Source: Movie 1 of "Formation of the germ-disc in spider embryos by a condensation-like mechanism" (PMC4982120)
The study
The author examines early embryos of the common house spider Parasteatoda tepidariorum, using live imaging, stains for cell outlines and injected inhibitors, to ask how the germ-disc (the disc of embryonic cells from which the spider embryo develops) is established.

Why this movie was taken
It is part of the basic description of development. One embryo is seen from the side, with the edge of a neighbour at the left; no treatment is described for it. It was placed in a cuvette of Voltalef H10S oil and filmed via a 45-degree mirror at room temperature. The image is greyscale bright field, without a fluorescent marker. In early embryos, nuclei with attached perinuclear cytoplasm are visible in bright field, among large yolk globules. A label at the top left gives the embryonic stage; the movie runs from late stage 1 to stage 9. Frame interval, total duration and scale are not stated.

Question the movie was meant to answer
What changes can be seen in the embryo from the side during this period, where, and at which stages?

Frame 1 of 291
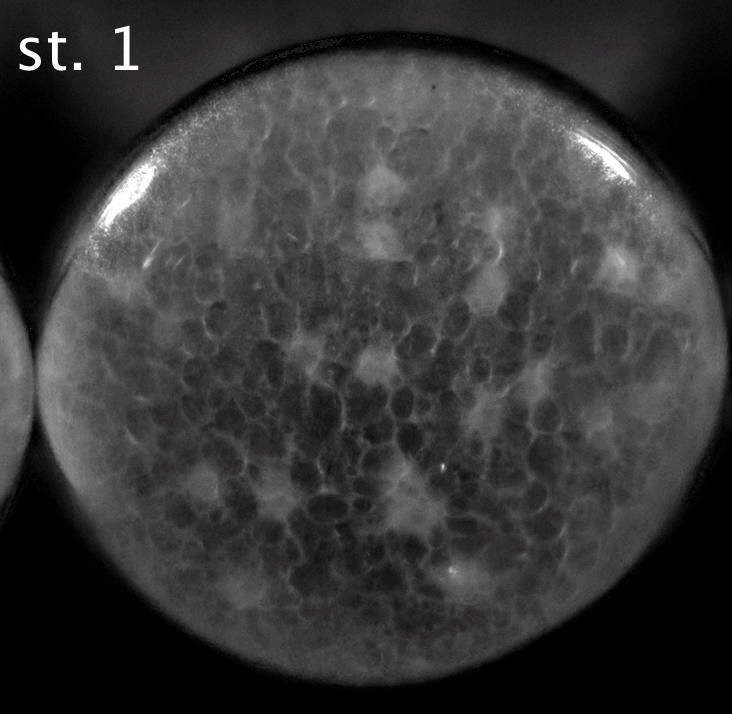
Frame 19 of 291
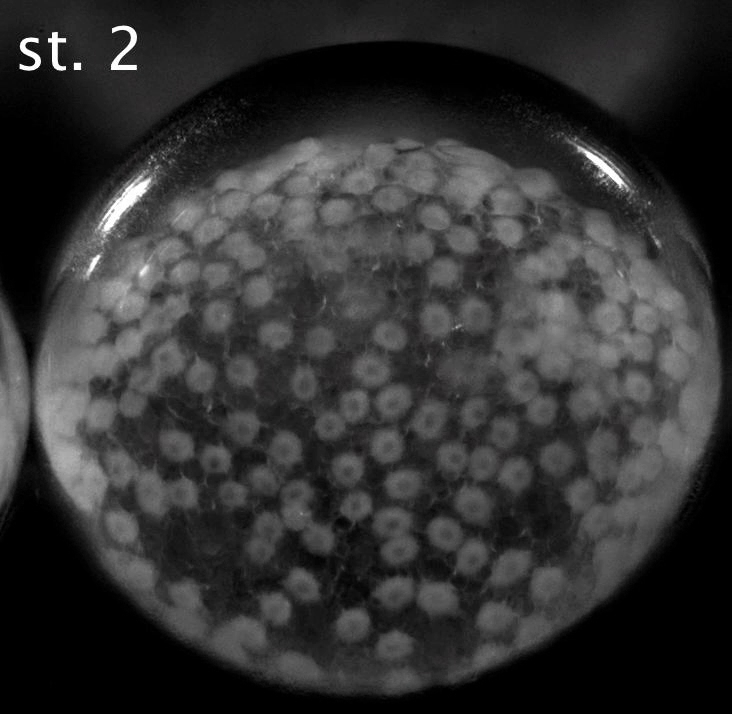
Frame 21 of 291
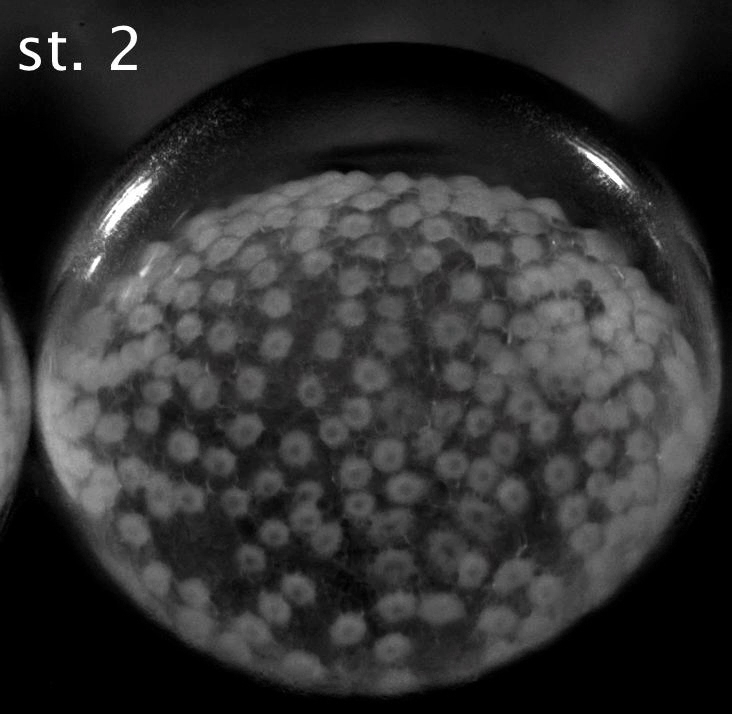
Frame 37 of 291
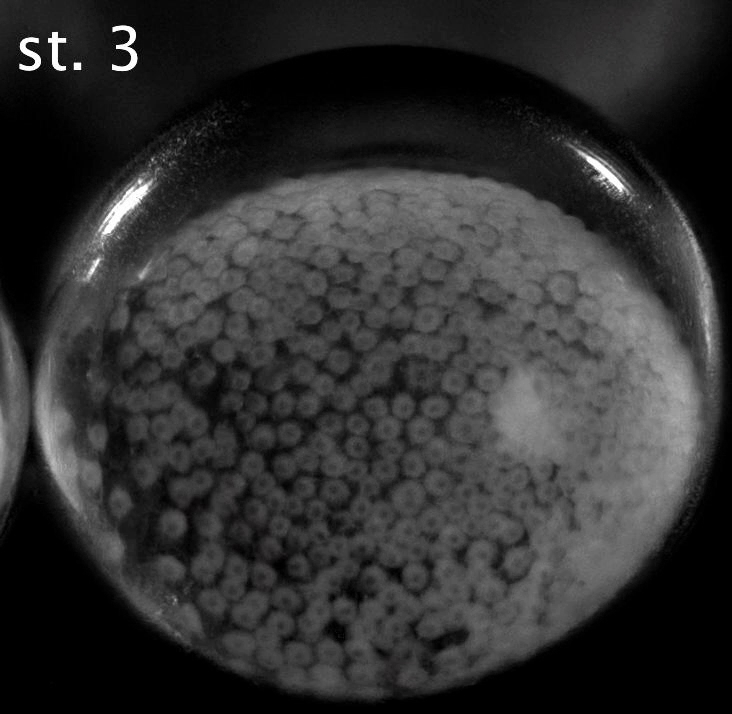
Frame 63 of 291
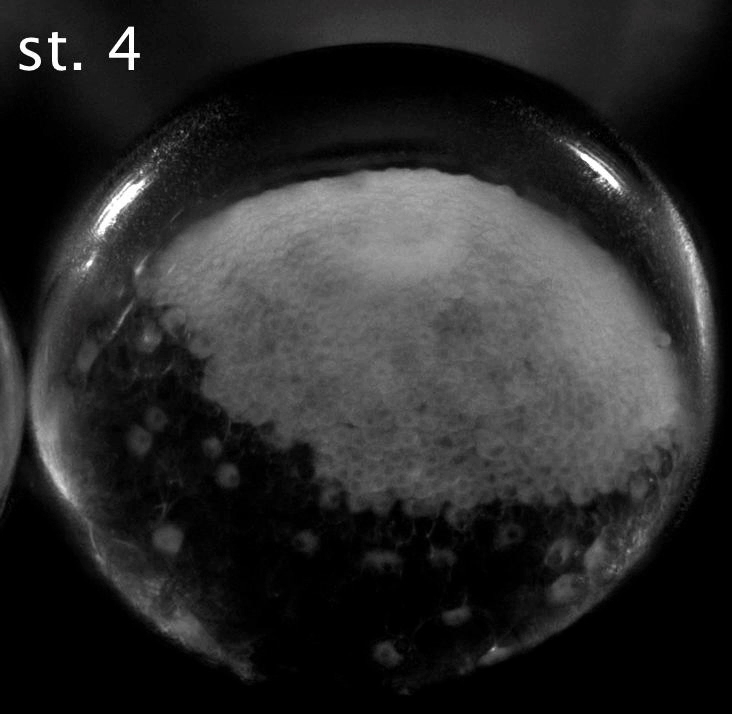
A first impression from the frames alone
A local crowd of cells precedes the opaque spot and the gathering of the disc. Seen: by stage 2 (clear at frame 17) a tight group of sharp, pale cells lies on one flank, while cells elsewhere are widely spaced and some are hazy. No margin has emptied yet. A compact opaque spot lies close to this place by frame 34, and the opposite margin then clears. Inference: the internalisation site, and perhaps the disc centre, may be chosen before cells converge, so the patch could be a nucleus for condensation. Bright field cannot show whether extra division, earlier arrival of nuclei or attraction causes the crowding, and surface curvature adds to it.

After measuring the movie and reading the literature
Cell cluster marks the germ-disc centre early
In a house-spider embryo a small group of touching surface cells appears while the egg contents are shrinking from the shell and, followed as tissue, leads to the bright spot at the centre of the embryonic disc, as the source paper already says.

Two tests that would settle this could not be run here: tracing single cells from the patch, and removing the patch. A third, counting cells, was run and did not support the claim by itself: the densest cap was within chance in 3 of 3 frames, and it lay away from the patch in 3 of 5. The counter merges touching cells, so this is weak evidence either way.

What is seen is nevertheless clear. Before a spider embryo has a disc, its cells are spread thinly over the yolk. Here a few pale cells touch one another on one flank at stage 2. Images are stored in pairs; in all 13 distinct images from frames 13-37 the patch is present, changing from touching cells to a rosette, a merged area and the compact spot. Tissue flow carries it to about 21 pixels from the spot, and carries the spot back to its inner side, though single points end 7-72 pixels away.

In 2 of 2 other embryos where the spot is visible, a cluster precedes it, judged by eye: Movie 2 and the Movie 10 water control. Intensity measurements there are weak or confounded. The alpha-amanitin embryo shows no cluster on its visible side, one embryo only.

The explanation is ordinary. The patch is the beginning of the primary thickening, the disc centre from which the cumulus arises. The source paper says that some cells cluster shortly after contraction and eventually form it, and Fig. 1, from this movie, marks the later spot. Later work reports Pt-Ets4 expression in this cluster before condensation, and symmetry breaking by uneven cell density with constricted cells at the pole.

That the patch organises condensation is untested. Being early and central fits it, but an earlier shared cue would look the same. In fuchi knockdowns the initial thickening forms and the disc still fails to stabilise, so it is not sufficient. Gathering and early division cannot be separated.

What remains is timing. The tissue edge withdraws between frames 11 and 21, and the cluster is clear at 13, so in this one embryo it is present during contraction rather than only afterwards. This is a refinement of a few images and deserves little weight.

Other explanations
1. Curvature or glare makes an ordinary area look crowded: about 7% as the whole explanation. For: the patch lies near the limb and a glint; density not significant. Against: same-radius comparison at frames 15 and 17, brightness ratio changing with time, continuous passage into the spot. 2. A chance crowd unrelated to the spot: about 8%. For: similar caps arise by chance in simulation, and other caps are as dense in 3 of 5 frames. Against: persistence, flow, 2 of 2 repeats. 3. Separate question of cause: early local division rather than gathering or apical constriction, about 35%, untested. For: the paper places the first asynchronous division at contraction. Against: it finds no difference in divisions between embryonic and extra-embryonic cells, though not in this patch; patch spread shrinks.

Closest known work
Nearest: PMC4982120 (source, opened): same cluster, same fate, same embryo. Left as new: only that the cluster is visible during contraction, not just shortly after. PMC9535882 (opened): symmetry broken at about 15 h by uneven cell density, with a few apically constricted cells at the pole; fuchi RNA on one side at 13 h without morphological asymmetry; initial thickening still forms after fuchi knockdown. PMC5574703 (opened): Pt-Ets4 marks the cluster that will form the disc centre before condensation at early stage 3; its knockdown leaves disc and thickening. PMC7082966 (opened): no morphological landmark in stages 1-2; advance determination unknown. PMC4618530 (search hit, not opened): gastrulation sites in other spiders.

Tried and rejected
Peak of smoothed brightness: caught by glints and rims. Largest-cap cell density as proof of crowding: within chance in 3 of 3 frames, densest cap elsewhere in 3 of 5. Rim intensity in Movie 2: bright at that angle before the cells arrive. Rim darkness in Movie 10: modest z, and the same sector is sometimes darkest earlier. The alpha-amanitin embryo as proof that the cluster needs transcription: one embryo, one side.

